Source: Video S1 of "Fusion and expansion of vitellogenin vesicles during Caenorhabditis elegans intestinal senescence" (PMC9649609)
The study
The authors examine how vitellogenins (yolk protein precursors made in the intestine) and yolk proteins are distributed in the tissues of adult C. elegans hermaphrodites of different ages, using immuno-electron microscopy and fluorescence imaging of tagged worms.

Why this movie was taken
To follow yolk in the pseudocoelom (the body cavity) in worms carrying tagged vitellogenins. The worm is a vit-2::gfp vit-3::mCherry knock-in at adult day 5 (AD 5); worms were cultured at 20°C. Green is VIT-2::GFP; mCherry marks VIT-3 and is presumably shown in red, so overlap would look yellow. The blue signal is not explained. It is a single panel. Labels in the opening frame name the pseudocoelom (two outlined regions), embryos and VV (vitellogenin vesicles, which are in the intestine). Red arrows were added by the authors to point at pseudocoelomic yolk. Scale bar 10 µm. The frame interval and total duration are not given, and no clock is visible in the frames supplied.

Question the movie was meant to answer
How does the yolk in the pseudocoelom behave over time in a worm of this age?

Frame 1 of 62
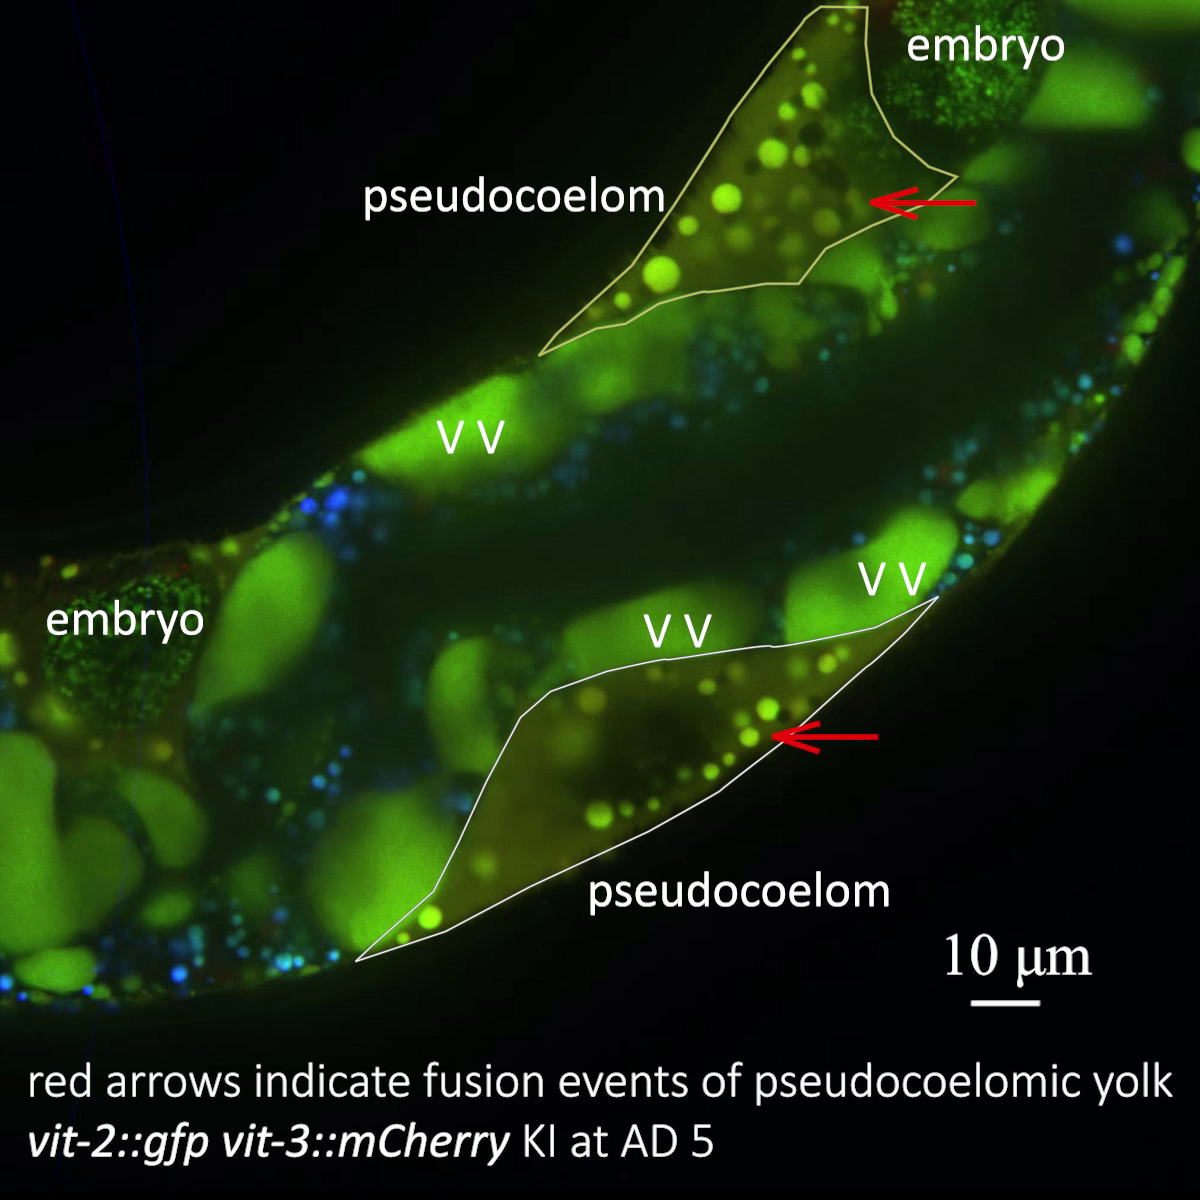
The worm's intestine makes vitellogenins and secretes them across its basal surface into the pseudocoelom, the fluid-filled body cavity. From other work, oocytes take up this yolk through the receptor RME-2 and pass it to embryos. Synthesis continues as self-fertility declines, so yolk accumulates in the cavity of ageing hermaphrodites. The movie asks whether that pool is static or remodels.

At adult day 5, the intestine is heavily loaded: vitellogenin vesicles, some over 20 µm long, flank its dark central region, probably the lumen, and are dominated by VIT-2::GFP. The two outlined pockets of pseudocoelom carry a more mixed VIT-2 and VIT-3 signal, so both proteins have probably left the gut. Here yolk exists in two forms, a dim diffuse pool and brighter, round droplets up to about 5 µm across. Their roundness suggests fluid, surface-tension-shaped bodies that could merge on contact, and several sit close together along the body-wall side. The authors' arrows mark sites of fusion, but a single frame cannot show merging. Embryos hold much finer VIT-2::GFP granules, consistent with provisioned yolk. The small unexplained puncta along the intestine are probably autofluorescent gut granules, which are lysosome-related organelles.

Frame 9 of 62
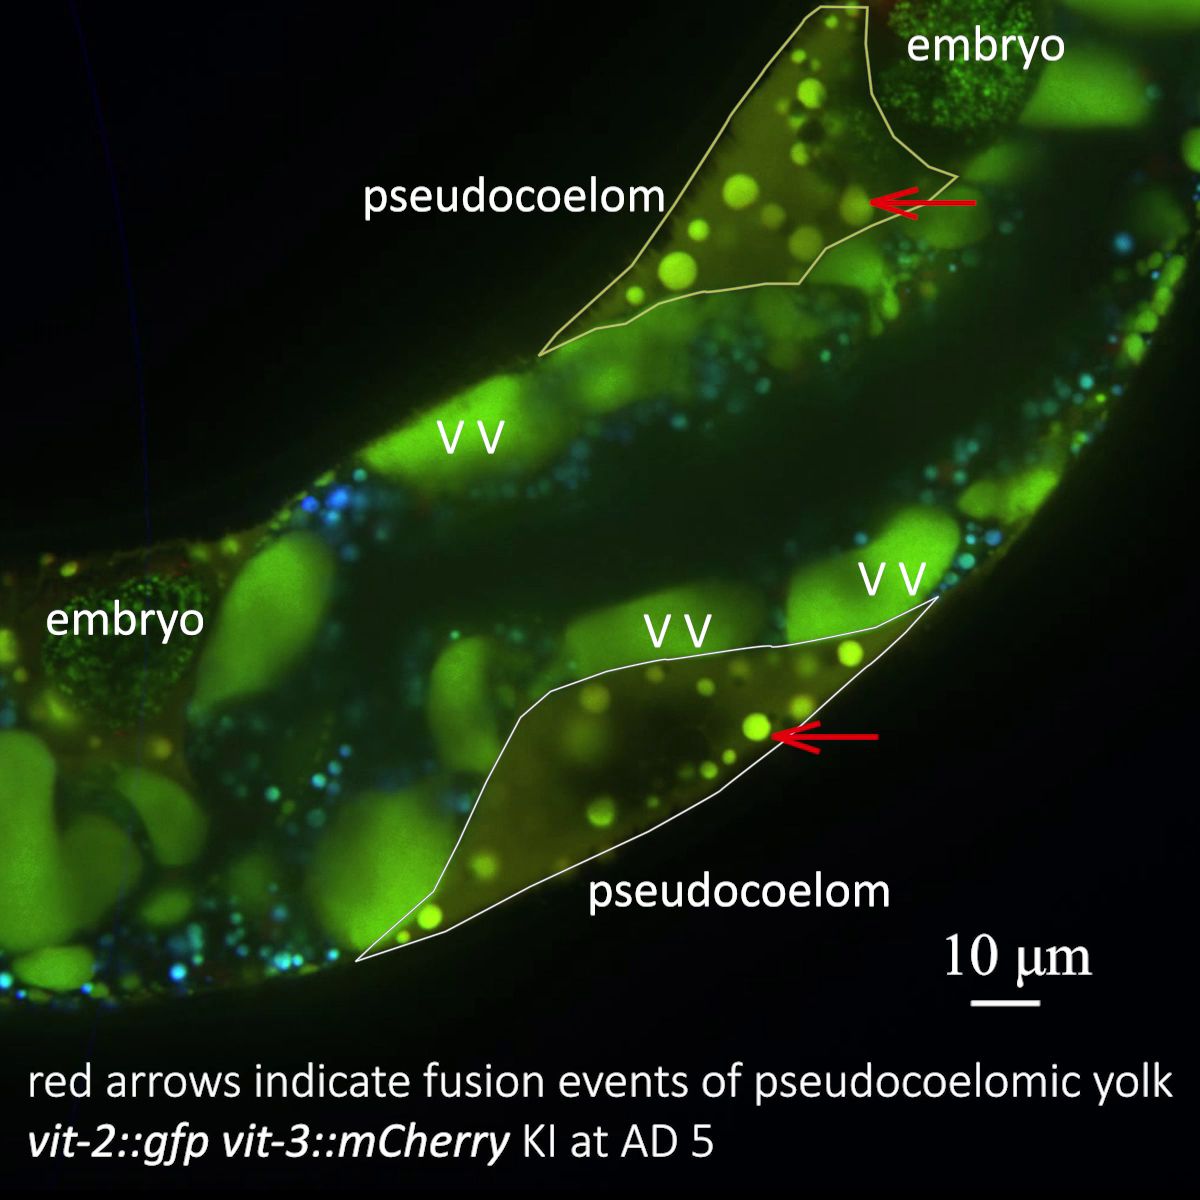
The yolk in the pseudocoelom is remodelling by coalescence, which supports the earlier idea that its droplets are fluid. Along the body wall of the lower pocket, small neighbouring droplets at the arrow give way to a briefly elongated body and then one round droplet just under 4 µm across. A close pair at the end of this pocket that lies against the large gut vesicle does the same, giving a droplet of about 3.5 µm. Surface tension probably drives the rounding once contact occurs, and the growth roughly fits pooling of two droplets of about 3 µm. Both VIT-2::GFP and VIT-3::mCherry stay with the merged yolk.

At the upper arrow, a blurred droplet elongates, then becomes larger and rounder, probably another fusion. Beside it in the same pocket, a droplet of about 4.2 µm jumps to about 4.8 µm and becomes slightly oval in the last step. It probably joined a droplet lying above or below it, though no contact was seen. A bright 4 µm droplet blurs and fades away early on, more likely by leaving focus than by fusing, since no neighbour grows then. Droplets shift while the nearby gut stays put, and this drift, perhaps from body-fluid movement, would bring them together. The intestinal vitellogenin vesicles and embryo granules do not visibly change, so the visible remodelling is in extracellular yolk.

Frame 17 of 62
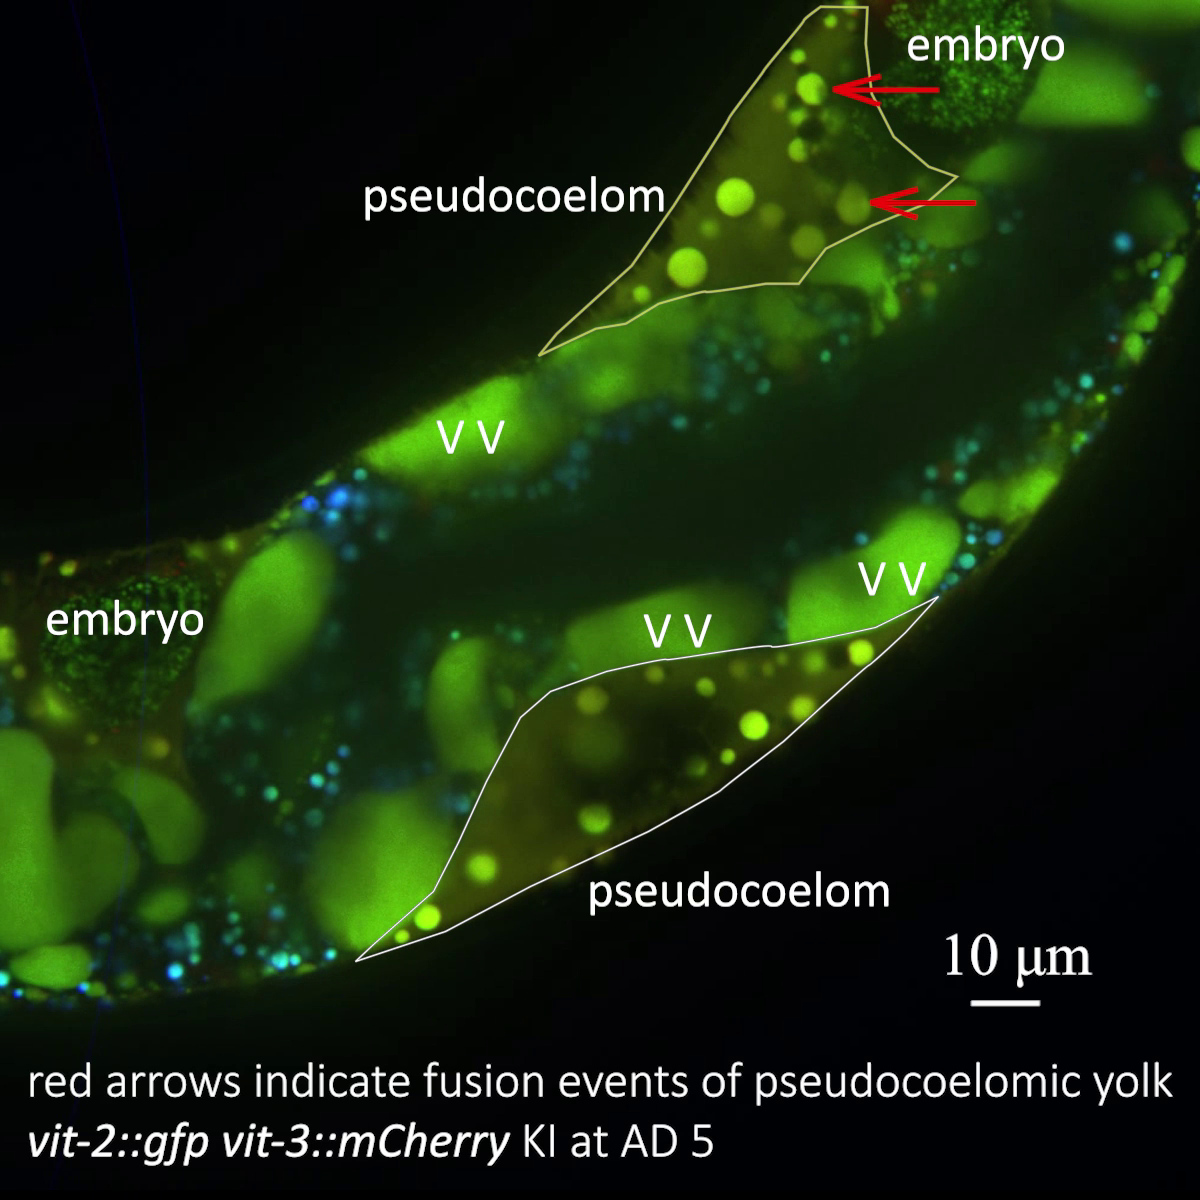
The pseudocoelomic yolk mostly drifts, and no new fusion is clear over this interval. In the upper pocket, a droplet just under 3 µm across dims and blurs between the two largest droplets, but it stays in place as a faint spot to the end of the interval. It therefore probably left focus and was not absorbed. The two large droplets do measure slightly more, about 4.8 to 5.2 µm and 5.3 to 5.5 µm. The first also becomes rounder and brighter, which fits a droplet that merged earlier relaxing and coming into focus; neither needs a gain of yolk.

The fused droplet in the lower pocket stays round and holds its size at just under 4 µm, so merging looks stable over this interval. Nearby small droplets shift or dim while several close pairs remain separate. Proximity alone is therefore not enough: probably fluid or a surface coat must be displaced first, or the pairs lie at different depths. The droplet beside the embryo, newly marked by the authors, shows no clear merger yet. The intestinal vitellogenin vesicles remain unchanged, giving no sign of fresh secretion.

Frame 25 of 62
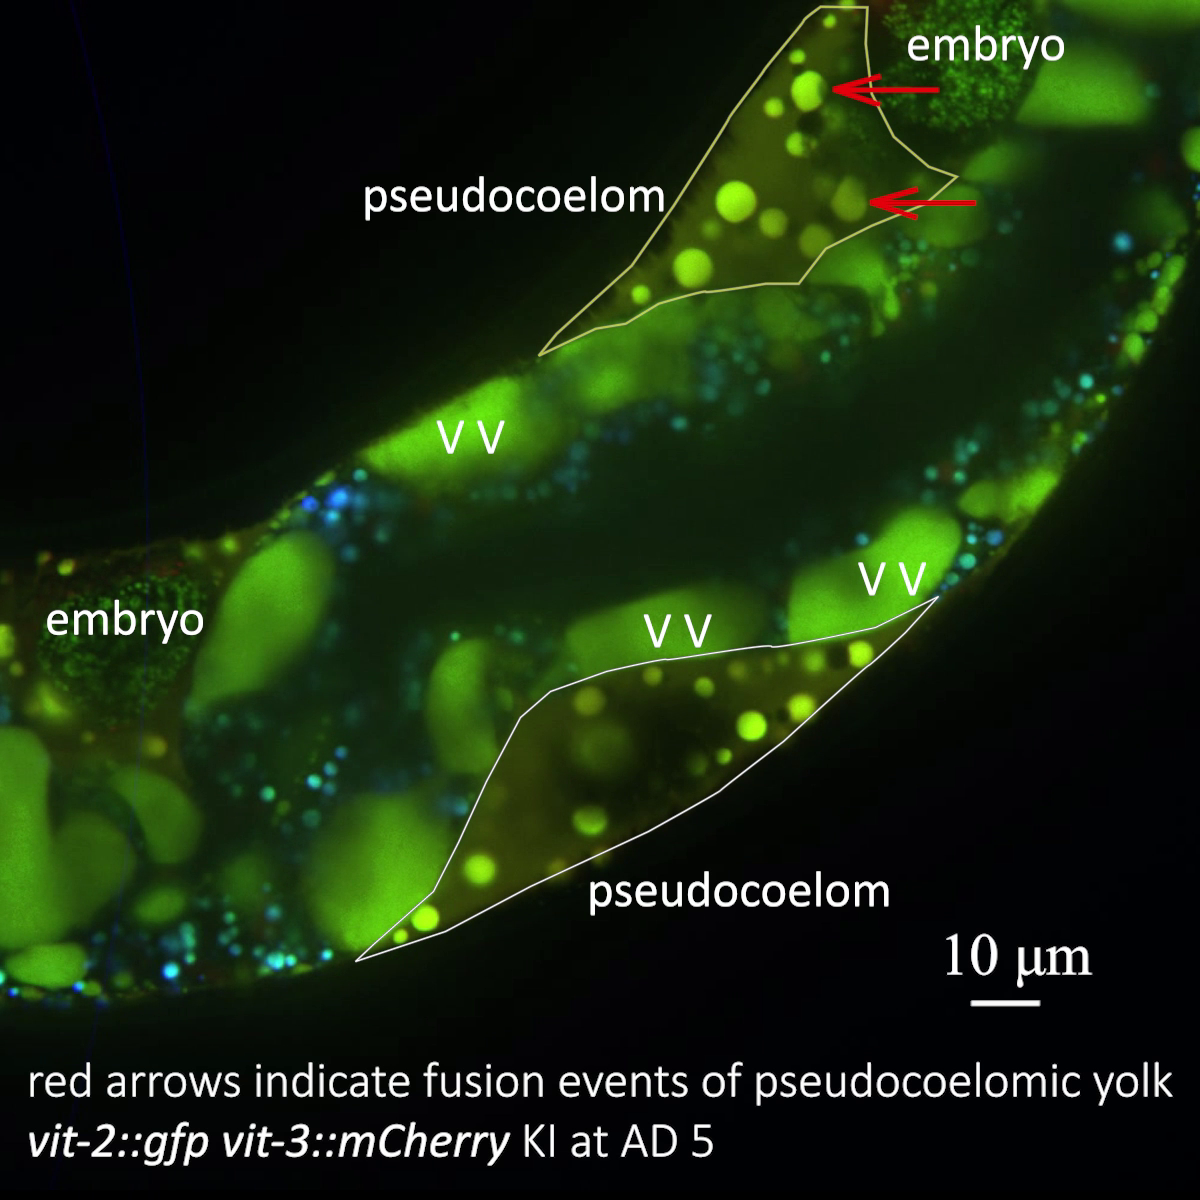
The yolk droplet beside the embryo now fuses with a smaller neighbour, the merger that was missing in the previous interval. Until late in this interval it stays about 4 µm across (roughly 4.6 by 3.6 µm), with a smaller droplet of 2 to 3 µm wedged between it and two dark bodies. Then VIT-2::GFP fills one lengthened body while VIT-3::mCherry still shows two parts joined only faintly. The two labels were evidently recorded at slightly different moments, so this catches the joining itself. By the current frame both labels mark one droplet equivalent to about 4.9 µm, with the small neighbour gone. The long wait and abrupt joining fit a barrier to contact, probably a thin fluid film or surface coat. The product does not become round: it stays about 5.8 by 4.2 µm, flattened where it meets the dark bodies, so these probably limit how far surface tension can reshape it.

Other droplets mostly drift. One near the largest droplet becomes sharper and brighter, more likely by moving into focus than by gaining yolk. The dim droplet at the other arrow shows no clear fusion, and the pair at the lower pocket's tip, away from the large marked gut vesicles, stays separate. The intestinal vitellogenin vesicles do not visibly change.

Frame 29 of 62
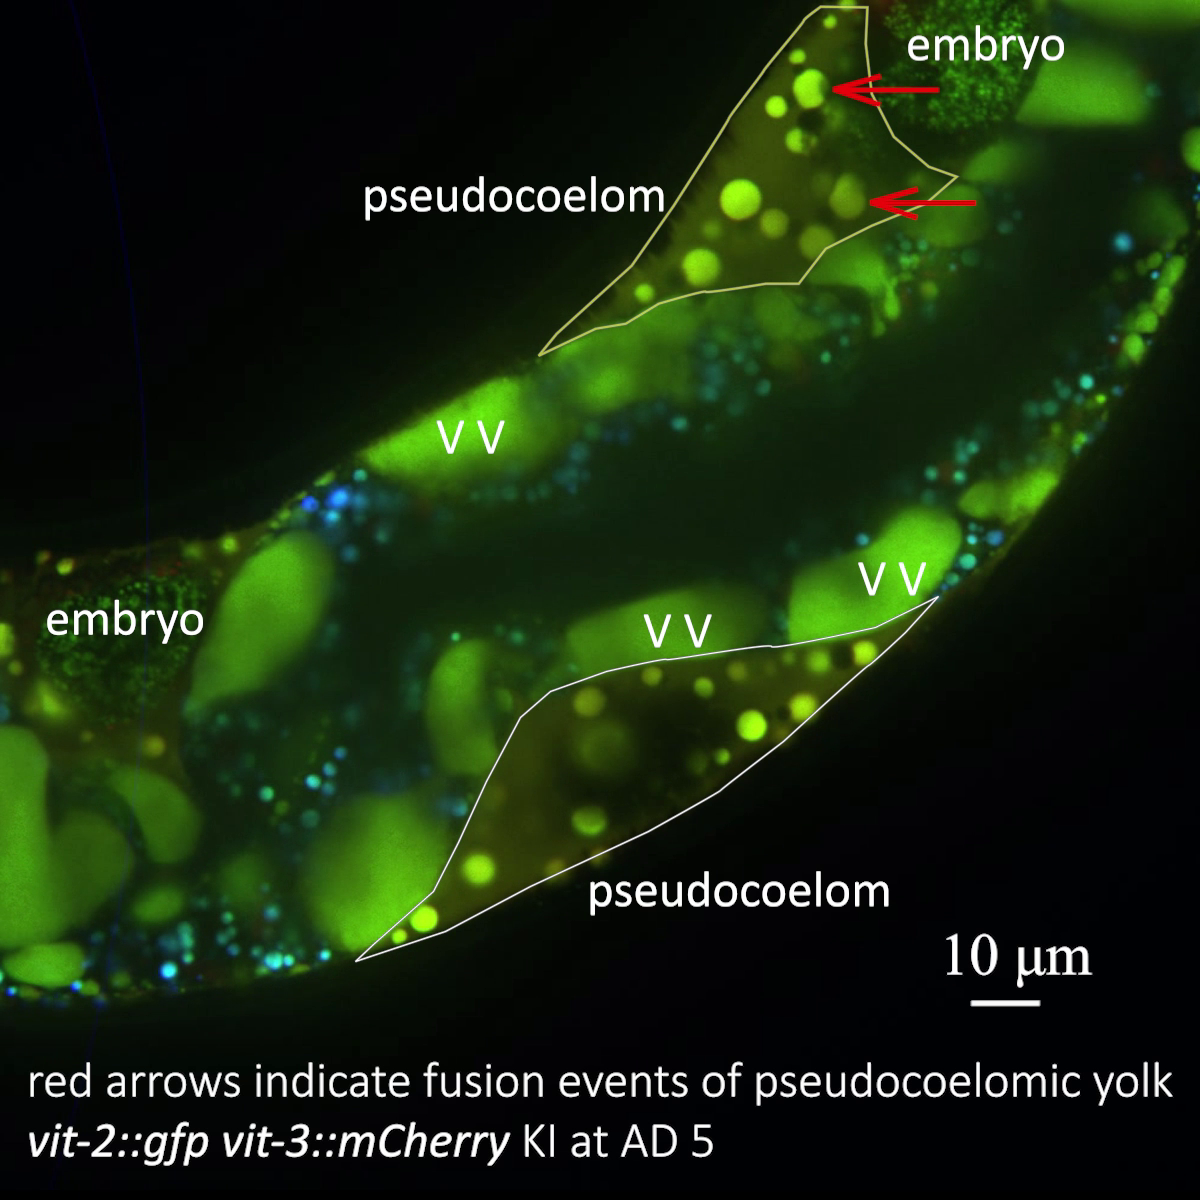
The yolk pool mostly rests over this interval, with no clear new fusion. The droplet beside the embryo stays about 5 µm across without splitting or regaining its neighbour, which supports a completed merger rather than two droplets overlapping at different depths. In the upper pocket, several sharply focused droplets hold nearly still, then shift by up to about 1 µm in the last step. The dimmer ones nearer the gut barely move, and nor do the intestinal vitellogenin vesicles, so this is local motion rather than a shift of the whole worm. Slight body-wall movement or cavity fluid flow probably causes it.

The dim yolk body at the lower arrow keeps a pointed, non-round outline throughout. Earlier fusions rounded up quickly, so this is more likely two droplets overlapping in depth, or touching with their surfaces still separate, than a merger in progress. The close pair at the lower pocket's narrow end also remains separate, again showing that proximity alone does not guarantee fusion.

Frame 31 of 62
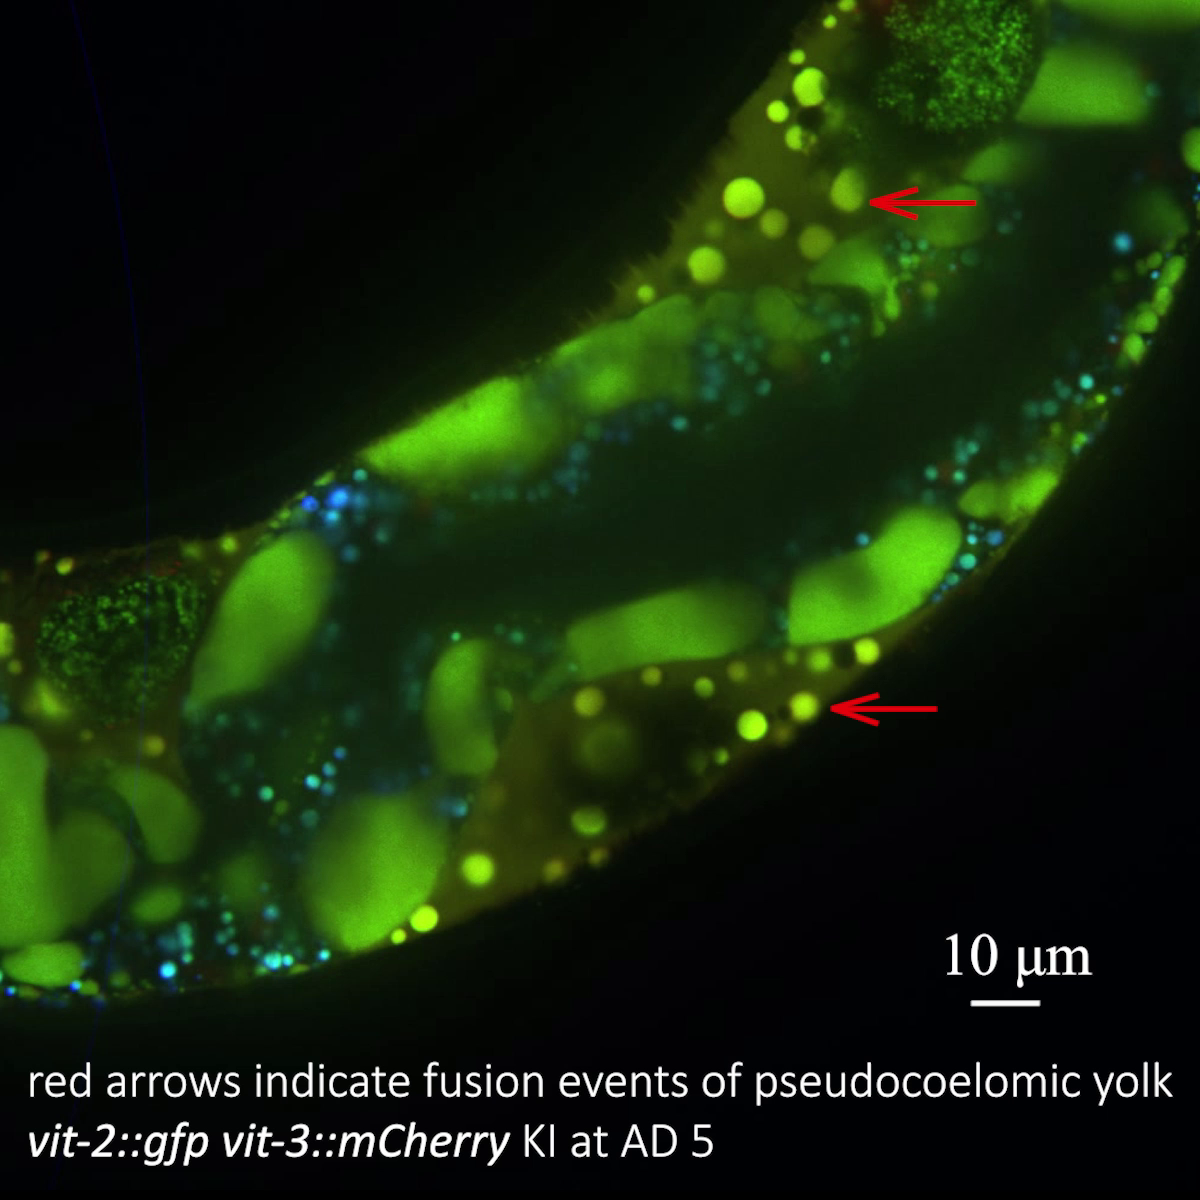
The yolk pool stays essentially at rest, with no fusion visible over this short interval. In the upper pocket, some droplets shift by no more than about 1 µm, while the merged droplet beside the embryo keeps its size and its flattened shape against a dark body. The pointed yolk body at the remaining upper arrow looks sharper but has not rounded up, so it still fits two droplets overlapping or touching with separate surfaces. The newly marked droplet on the lower pocket's body-wall side keeps its size, though a dim neighbour now shows beside it, where the outline previously crossed.

Several dark, round bodies sit against the droplets and exclude both VIT-2::GFP and VIT-3::mCherry. They may be lipid-rich bodies, so the cavity probably holds more than one immiscible phase; this movie cannot identify them. The vitellogenin vesicles and embryos look clearer as the labels vanish, but keep their shapes and positions, so this is not evidence of new synthesis or uptake.

